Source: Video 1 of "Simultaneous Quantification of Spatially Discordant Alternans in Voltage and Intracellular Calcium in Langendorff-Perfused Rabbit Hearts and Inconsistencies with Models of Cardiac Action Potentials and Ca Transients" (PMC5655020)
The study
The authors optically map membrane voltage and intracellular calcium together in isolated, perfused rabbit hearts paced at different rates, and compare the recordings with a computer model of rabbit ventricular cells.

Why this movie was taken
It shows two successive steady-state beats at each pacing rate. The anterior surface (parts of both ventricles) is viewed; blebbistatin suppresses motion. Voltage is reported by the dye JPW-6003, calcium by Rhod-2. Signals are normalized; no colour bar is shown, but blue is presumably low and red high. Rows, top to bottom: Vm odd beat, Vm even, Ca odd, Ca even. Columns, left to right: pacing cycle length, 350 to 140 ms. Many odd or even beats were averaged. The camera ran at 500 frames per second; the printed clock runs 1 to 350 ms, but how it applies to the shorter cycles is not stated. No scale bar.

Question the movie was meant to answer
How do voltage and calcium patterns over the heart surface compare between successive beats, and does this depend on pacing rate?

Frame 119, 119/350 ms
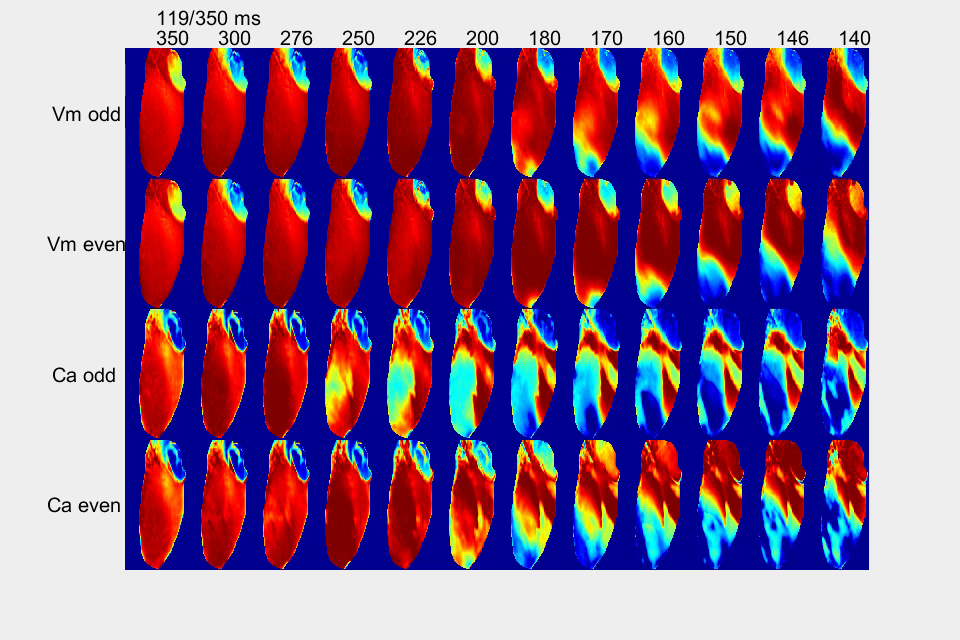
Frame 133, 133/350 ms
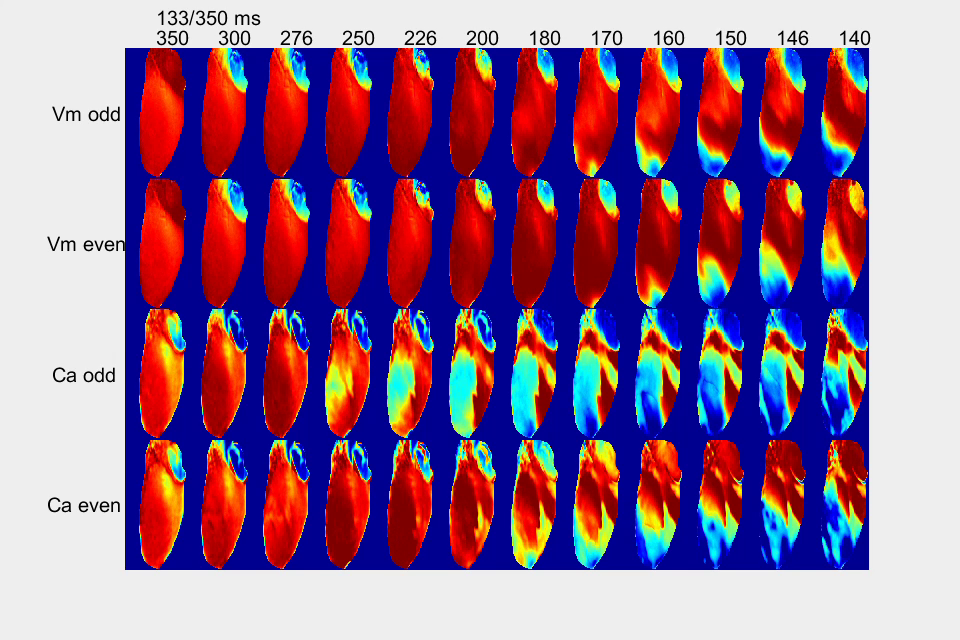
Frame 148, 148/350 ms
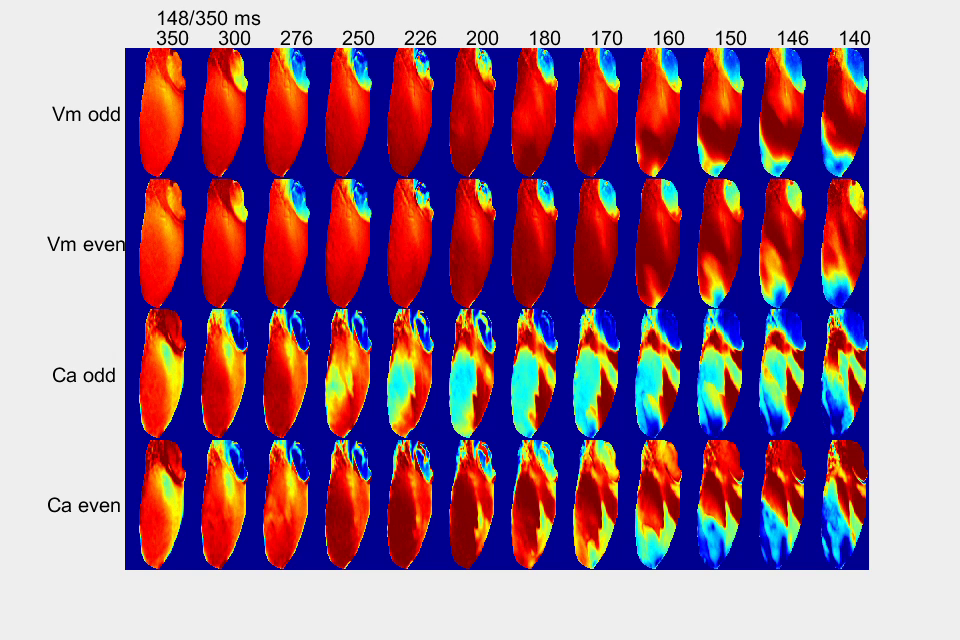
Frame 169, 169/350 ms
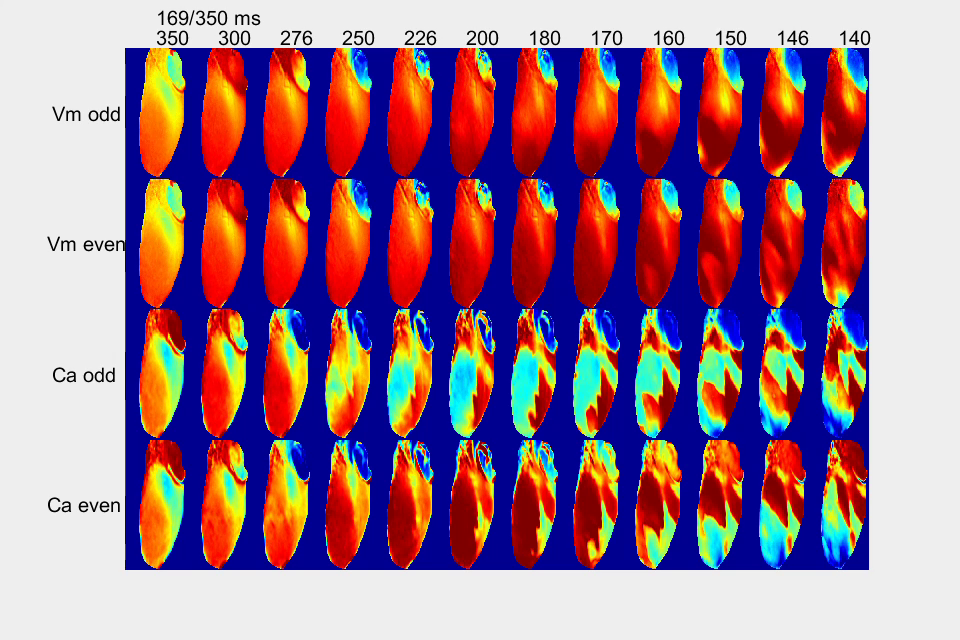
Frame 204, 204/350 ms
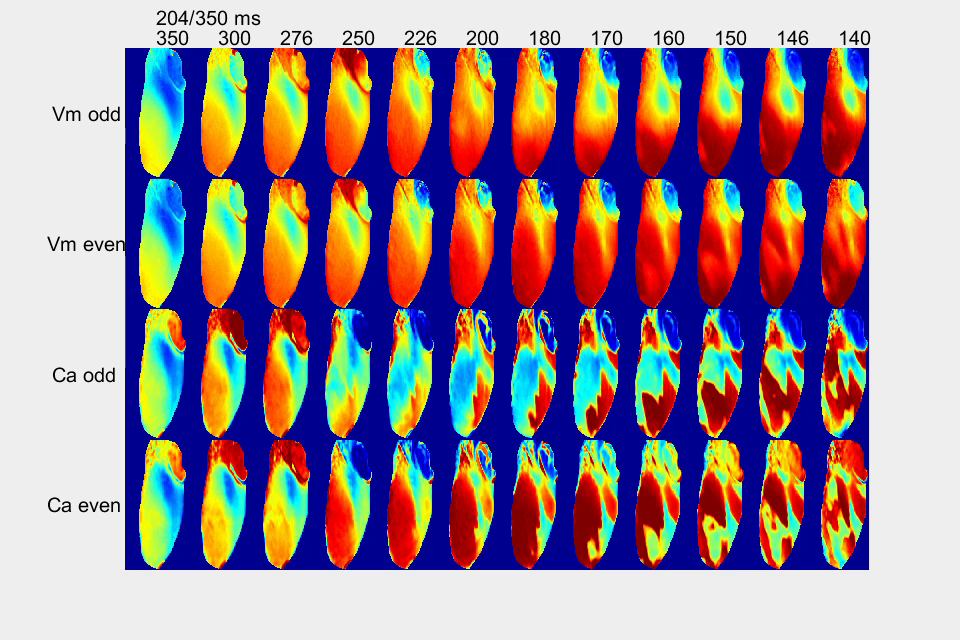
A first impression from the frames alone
The 2:1 atrial response is slower than its long recovery interval predicts, suggesting blocked beats still penetrate the conduction pathway. Seen: at 350 ms pacing the flap fires about 118 ms after each stimulus. At 200 ms it fires only once per two beats, so 400 ms apart, yet about 135 ms after the odd stimulus. At 146 ms it fires every 292 ms after about 145-149 scaled ms, whereas 1:1 firing every 300 ms took only about 121-127 ms. At 140 ms the half-rise falls near clock 38-43 of the even beat, roughly 155 ms after the odd stimulus. Established: AV nodal delay depends on recovery since the last activation, and a blocked impulse can still leave nodal tissue refractory (concealed conduction). Inference: if only the conducted beats mattered, the delays at 400 and 292 ms should be no longer than those at 350 and 300 ms. The excess of about 20 ms suggests the blocked even impulse invades part of the pathway. The atrial and nodal identities are themselves inferred.

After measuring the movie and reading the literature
Skipped-beat atrial response arrives late
When the ventricles of a rabbit heart are paced so fast that what looks like the atrium answers only every second beat, the answers come about 7-26 ms later than the long rest would predict in all 14 such recordings; slower spread through the ventricles explains this in about 4 of the 14 and part of it elsewhere, and a hidden effect of the skipped beats is possible but untested.

What cannot be tested comes first. These movies hold no His or nodal signal and no trial with the blocked stimulus omitted, so concealed conduction remains an inference, and the two recordings are probably one heart.

Pacing a ventricle can drive the atrium backwards through the His-Purkinje system and AV node. A flap at the base behaves like such an atrium: it fires brief action potentials long after the ventricle, once per beat at slow pacing and once per two beats at fast pacing. Its identity is inferred from position, shape and timing.

The first reader's timing is correct. Each column is stretched to one pacing cycle. In 1:1 conduction the base-paced delay rises from 117.5 ms at 350 to 142 ms at 250. In 2:1 it is 133.7 ms at 200 and 154.5 at 140. Against 1:1 beats with the same atrial interval it is late in 14 of 14 columns, by 13-26 ms with base pacing and 7-20 ms with apex pacing; calcium agrees in 13 of 13.

The inference does not follow directly. The delay begins at the stimulus, so it includes spread through ventricle excited at every short cycle, and that spread slows. Subtracting it site by site removes the excess (median 3 ms or less) in 4 of 14 columns, all apex-paced at 150 ms and below.

It does not remove it with base pacing. More than 5 ms remain at 399 of 400 sites at 200 ms, 380 of 400 at 146 and 389 of 400 at 140. At 180-160 the answer depends on the site. The base, where least is removed, is probably a poor reference, because apex pacing reaches the flap sooner than base pacing.

The 200 ms column is the most telling. Corrected delay falls from 200 to 180 ms at 374 of 400 sites and from 200 to 170 at 270 of 400, although the atrial interval shortens. Blocked beats penetrating deepest at the onset of block would do this. So would nodal fatigue after near-critical conduction in the downsweep. Against the idea, the fall is only 1-3 ms near the base, the residual grows again towards 140 ms, and the matching step in the apex movie starts from a mixed column.

The paper does not treat atrial timing: searches found no passage, and of its seven figures only Fig. 1 shows the flap's voltage, at one instant. Blocked beats entering the rabbit node are known; I found no openly licensed report of this retrograde optical case.

Verdict: the late response is real and repeats. Ventricular slowing is one cause. The remainder lies in unseen tissue, and concealed conduction is one of several candidates.

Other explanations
Visible ventricular slowing alone: accounts for 4 of 14 columns at the median site; contradicted at Movie 1 PCL 200, 146 and 140. About 15% as the whole explanation, allowing for unseen septum and endocardium.
Rate-dependent His-Purkinje slowing below the block: fits the growing Movie 1 residual at short cycles; not separable without a His signal. About 40% as a contributor.
AV-nodal fatigue or hysteresis from the preceding rate (downsweep, 150-200 stimuli each): fits PCL 200 after the mixed 226 column and the later fall; against, nodal rate is lower in 2:1. About 30% as a contributor.
Irreversible rundown: the apex recording, probably later (labels Rec10, Rec11), again gives 117 ms at PCL 300; under 10%, but site differs and order is inferred.
Averaging artefact: real at 226 and both 180 columns; at 200 the rise is narrow (10-11 ms) with no even response, so not the main numbers.
Clock misreading: excluded.
Independent sinus rhythm: unlikely, since responses stay locked through stacking of at least 150 cycles.
Retrograde dual-pathway switch: Movie 2 PCL 200, still 1:1, jumps from 136 to 181 ms; not tested.

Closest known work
Nearest opened: PMC10036810 (passages), a rabbit AV-node model with retrograde conduction curves and Wenckebach behaviour. It says earlier rabbit-based models simulate nodal recovery and concealed conduction, and lists Xu, Billette and Lavallee 2006 'Concealed conduction in nodal dual pathways' and Mase 2012 (neither opened). Same: recovery and concealment as determinants of delay. Differs: no optical delay under 2:1 ventricular pacing in the passages read.
PMC4070392 (passages): optical rabbit heart, anterograde AV delay grows at shorter PCL, 2:1 block in acidosis. Differs: anterograde; no delay analysis within 2:1 in those passages.
PMC11009421 (passages): in rabbit node, blocked atrial premature beats leave dying local responses and concealed re-entry. Same: blocked beats enter the node. Differs: premature beats from the atrium.
PMC4224508 (passages): rabbit atrial model with retrograde nodal conduction; no 2:1 delay comparison there.
Left as new: the optical retrograde case with ventricular spread measured in the same beats, and the fall in corrected delay just after 2:1 begins (one clean instance).

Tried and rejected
My first draft said ventricular slowing explains nearly all of Movie 2 from PCL 170 down; the per-site test narrowed this to 150-136: at 160, 207 of 368 sites keep more than 5 ms, and at 170, 103 of 368. Clock misreading, repeated frames and averaging were checked; no repeated frames. The last 1.5% of frames, which fade in Movie 2, were interpolated. The base as sole reference was rejected: apex pacing reaches the flap sooner than base pacing (117 against 124 ms at 300; 126 against 142 at 250) although it excites the base about 35 ms later, so entry is probably elsewhere (inference).

